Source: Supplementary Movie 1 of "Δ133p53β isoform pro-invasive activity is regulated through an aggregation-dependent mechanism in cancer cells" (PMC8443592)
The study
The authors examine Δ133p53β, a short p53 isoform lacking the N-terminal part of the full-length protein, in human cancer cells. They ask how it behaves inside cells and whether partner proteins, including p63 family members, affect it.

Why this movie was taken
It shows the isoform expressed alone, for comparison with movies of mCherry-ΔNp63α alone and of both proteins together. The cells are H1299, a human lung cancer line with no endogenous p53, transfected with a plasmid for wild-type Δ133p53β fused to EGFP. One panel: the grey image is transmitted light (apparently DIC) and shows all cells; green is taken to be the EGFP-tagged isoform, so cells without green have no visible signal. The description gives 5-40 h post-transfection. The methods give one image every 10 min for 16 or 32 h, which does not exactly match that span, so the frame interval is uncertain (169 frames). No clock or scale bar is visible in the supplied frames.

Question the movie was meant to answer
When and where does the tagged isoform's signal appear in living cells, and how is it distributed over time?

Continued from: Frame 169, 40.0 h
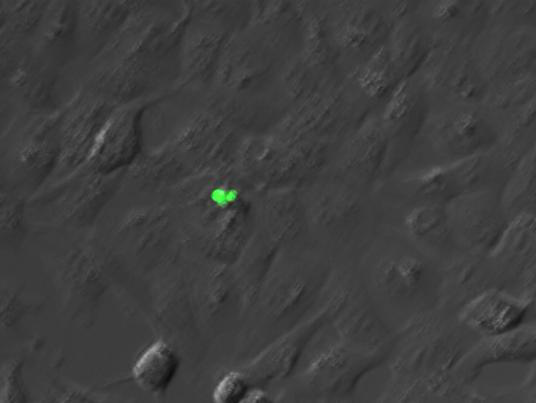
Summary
H1299 cells lack endogenous p53, so any Δ133p53β-EGFP must come from plasmid that a cell takes up and expresses. From 5 to 15 h every cell stays EGFP-negative while the population divides, re-spreads and migrates. At about 15.2 h one cell crosses detection with a single faint focus. Its displayed signal stays low until 20 h, nearly doubles by about 20.6 h and then triples between 22.1 and 25.4 h, as a rounded body with a smaller companion forms. Growth then continues in steps to nearly 20 times the 20 h level by 40.0 h. From about 29 h there are three bodies: a large dense one, a knob and a ring-like one. After 34 h most of the visible gain is in the smaller bodies, and by 40.0 h the group packs together without clear merging. Continued synthesis feeding poorly folded protein into existing aggregates is the likeliest process; Δ133p53β is reported to have a high aggregation propensity and to form nuclear speckles as well as cytoplasmic signal [PMC7698932], so nuclear bodies or vesicles are not excluded. The host initially spreads and migrates, then loses its process by 34.4 h and dwindles until no outline can be distinguished. EGFP-negative neighbours keep dividing, and the sparse field becomes nearly confluent.

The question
The movie answers partly. The 5.0 and 15.0 h frames show no signal; detection begins at about 15.2 h on the nominal clock, in one cell only. The 20.0, 31.5 and 40.0 h frames show the isoform in a small focus, then in one bright body with fainter companions, then in a tight group of three, with no visible diffuse nuclear or cytoplasmic pool. Its distribution over time in this cell is therefore clear: focal, growing and persistent. Whether the bodies are nuclear or cytoplasmic is not, because no nuclear marker is present. Background is clipped to zero in this display, so dim diffuse protein would be hidden; the paper's FRAP movie does show a faint diffuse pool around the foci of another Δ133p53β-EGFP cell. The large body reaches the top of the display range, so its late growth is underestimated. One cell cannot establish typical timing; in the paper's co-expression movie, EGFP foci are visible in several cells much earlier in the sequence.

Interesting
First, the bodies stay distinct for hours, even in contact. This suggests solid-like or scaffolded aggregates rather than liquid droplets (moderate confidence; resolution is limited). The paper's FRAP movies support it: a bleached focus regains only about 7% of its lost signal over 29 frames, whereas EGFP alone is diffuse and regains about a third over the same number of frames. Those are single cells, and equal frame intervals are assumed. An aggregate dye and more bleached foci would test it further.

Second, one smaller body looked ring-like from about 25 to 38 h, and a rounded outline was visible there in transmitted light from about 23 h, before it carried clear EGFP. It could be a shell or a vesicle coat, perhaps from quality control or autophagy, but thresholding and compression could produce the same look (low confidence). Confocal stacks with nuclear, p62, LC3 and LAMP1 markers, or correlative electron microscopy, could distinguish these.

Third, the host never visibly divided during about 24 h of expression and dwindled late, while neighbours divided. Aggregate toxicity, arrest, transfection stress or death with engulfment could explain this (low confidence, one cell). Tracking many positive cells against EGFP-only and untransfected cells, with cell-cycle, caspase and membrane reporters, would test it.

